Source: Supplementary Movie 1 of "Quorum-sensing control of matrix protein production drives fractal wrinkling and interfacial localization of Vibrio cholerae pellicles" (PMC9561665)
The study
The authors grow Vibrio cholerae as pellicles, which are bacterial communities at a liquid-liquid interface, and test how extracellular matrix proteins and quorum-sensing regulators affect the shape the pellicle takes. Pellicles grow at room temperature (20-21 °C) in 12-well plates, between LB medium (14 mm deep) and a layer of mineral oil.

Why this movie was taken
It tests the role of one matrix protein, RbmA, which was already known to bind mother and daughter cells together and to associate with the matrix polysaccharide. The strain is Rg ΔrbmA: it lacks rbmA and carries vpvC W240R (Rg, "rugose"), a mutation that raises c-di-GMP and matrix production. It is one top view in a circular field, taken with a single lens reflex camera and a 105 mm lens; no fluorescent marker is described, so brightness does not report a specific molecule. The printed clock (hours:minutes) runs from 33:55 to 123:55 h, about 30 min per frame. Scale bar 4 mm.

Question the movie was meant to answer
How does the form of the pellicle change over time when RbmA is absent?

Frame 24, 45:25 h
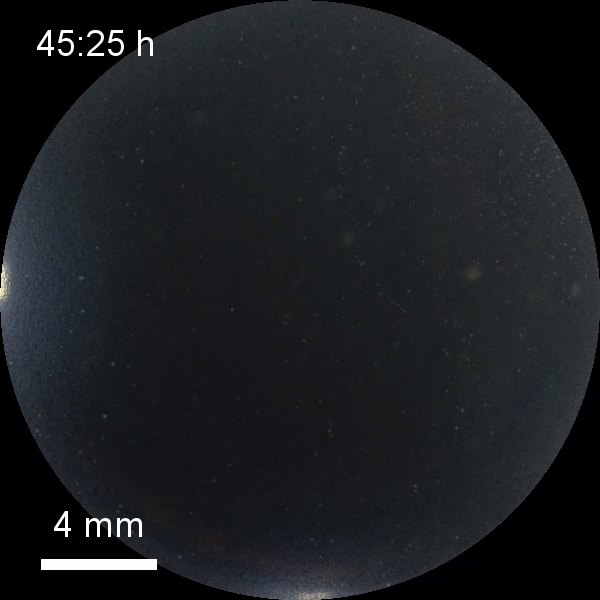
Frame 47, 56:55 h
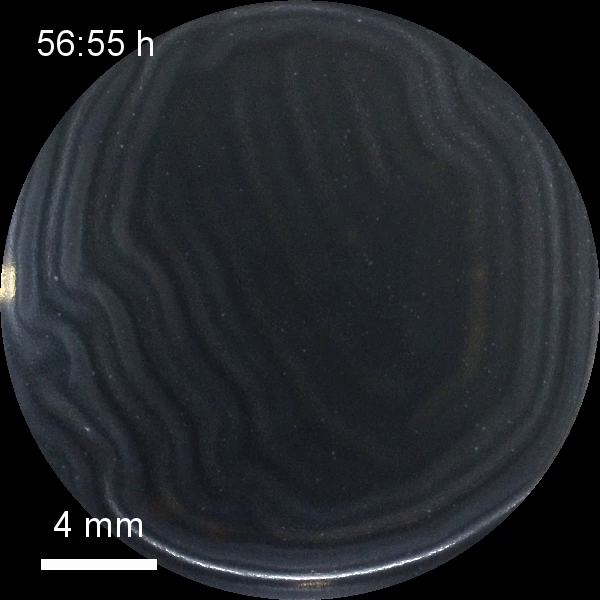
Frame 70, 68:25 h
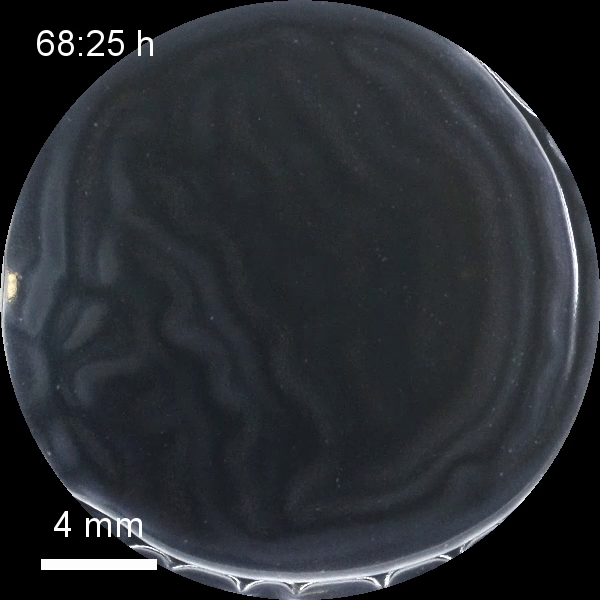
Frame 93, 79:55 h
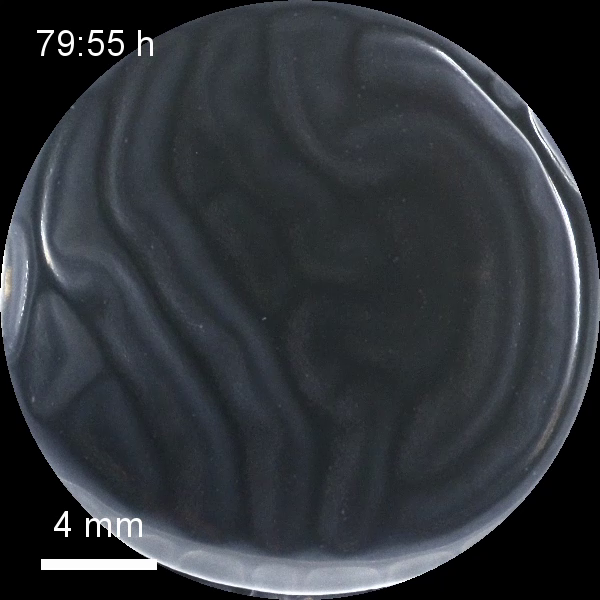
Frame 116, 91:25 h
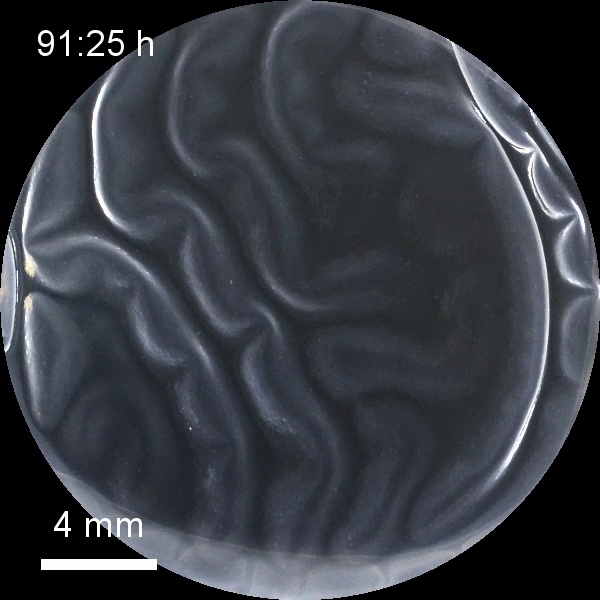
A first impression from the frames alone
One-sided loss of relief while the rest of the sheet keeps its wrinkles. Seen: deep loops present at 64:25 h open at 66:55 h and are shallow, with wavy remnants, at 68:25 h, while the fold on the opposite side stays sharp. The notes measured faster outward motion behind the loops at this time. Inference: compression is released through a local failure of the rim, so wall adhesion may set how much compression this film can store. Local yielding, a hidden tear outside the view or a leak of liquid across the interface could look similar.

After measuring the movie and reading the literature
Bacterial skin suddenly slackens on one side
In one film, a wrinkled floating sheet of cholera bacteria slid about half a millimetre towards one side of the dish within about two to three hours and its wrinkles there sank, while the fold on the opposite side stayed sharp.

What cannot be shown comes first. The wall lies outside the view, so loss of adhesion there is untested. Whether movement began at the rim and spread inward was tested and is not resolved: at the first frame of change 2 of 7 near-rim specks and 1 of 5 further-in specks exceeded their drift; half an hour later all 12 did. It is one event in one pellicle.

The observation itself is real. A pellicle is a living skin that grows, presses against its dish and buckles. By 64-66 h this V. cholerae pellicle lacking RbmA held deep loops near the lower-left edge and strong ridges behind them. Between 66:25 and 68:25 h the loops opened and the ridges sank to faint zig-zags. A relief proxy fell by about half at lower left, and by a third or more at upper left, bottom and centre. It rose by about half at bottom right for a few hours, and the right rim fold stayed sharp. Such opposite changes are not lighting or focus. The reader placed the opening slightly early.

Specks in the sheet were drifting outward all round the dish, so the rim was never a fixed clamp. At lower left this drift surged to about six times its usual rate in 12 of 12 tracked specks, then decayed. A broad strip travelled about 0.4-0.6 mm nearly as one, while an inner speck moved about 0.1 mm. The simplest reading is a local slide at or beyond the rim that released compression. Unrolling of the stored loops alone, or general yielding, remains possible. Against the slide, slight relief loss at rim and centre preceded the surge, and the opposite side was already slowing. Loss of liquid fits poorly, since relief rebuilt by about 77 h.

The same detector found no equivalent in four other top-view movies, nor did viewing a fifth close-up. No second ΔrbmA movie exists, so nothing ties the event to the mutation; in Fig. 3k rbmC and bap1 expression is similar to the parent.

The paper uses this movie to show ridges without finer wrinkles. Figs 2, 3, 4 and S1 show stills and fractal dimension, not this release. The nearest opened paper supplies the principle, growth against confining walls. What is left as new is a spontaneous, partial and recoverable release. It is what that principle predicts if a boundary gives. Replicates with wall and side views, at finer time steps, would decide.

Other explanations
(a) Sudden unrolling of the stored near-wall loops without adhesive failure: 0.25. For: loops visibly open and near-rim and further-in motion begin together within 30 min. Against: near-rim specks also move towards or out of the field edge.
(b) Hidden tear or peel outside the field: looks the same as slip from here; included in the 0.55.
(c) Bulk yielding: 0.1. For: start at the rim is not resolved; the stretch is mainly inside the moving strip; the authors say RbmA gives biofilm its high elasticity. Against: directed motion towards one side; relief rebuilds in about 10 h.
(d) Liquid leak, oil loss or interface level change: 0.05. Against: opposite fold stays sharp and bottom-right relief rises.
(e) Plate knock as direct cause: 0.04. Against: motion builds and decays over about six frames; a knock as mere trigger is not excluded.
(f) Camera, lighting or splice artefact: 0.01. Frame differences ordinary (126-164 x1e-4 over f61-69) with opposite changes by sector.

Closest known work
PMC8157956 (PNAS 2021; passages opened), the nearest: same system; chamber walls confine the pellicle and growth against them produces the wrinkling stress. Same: wall-borne compression. Different, and what is left as new: a spontaneous, one-sided, recoverable loss of relief with outward sliding, not in the passages read.
PMC9561665 (opened): ΔrbmC Δbap1 pellicles peel and collapse. Same: a compressed pellicle losing its wrinkled state. Different: downward and whole-sheet, not lateral, partial and recoverable.
PMC3161981 (abstract opening only): Bap1 anchors biofilm to surfaces; RbmA strengthens cell-cell attachment. Not opened.
From memory, unchecked: cutting or freeing Bacillus subtilis pellicles relaxes wrinkles; search did not return it. Searches 24, 30 and 32 returned no matching report in titles and abstract openings.

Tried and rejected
1. Rim-first onset: tested with 12 lower-left specks; not resolved at 30 min. Withdrawn as support.
2. Later peak further in: withdrawn; specks at r=140-220 surge in the same frame as the rim.
3. Opposite drift slowing as a response: weakened, since it began at about f60.
4. Detector hits at f103-111, right side: the ring fold moving out of the measuring zone.
5. Hits in other movies: ΔhapR f18 and luxOD61E f45 are folds crossing sectors; ΔrbmC Δbap1 f19 falls in its collapse interval; early luxOD61E hits are fading reflections; luxOD61E ΔhapR none. The detector does find the main event.
6. The f57-63 fall at 1-2 o'clock: a kink straightening slowly, without a burst.
7. Patch vectors on changing ridges discarded as mismatches. One right-side speck with +12.4 px excess among 13 (others -7.3 to -1.9) is unexplained, probably a mislink; likewise one upper-left rim speck (+18.1).

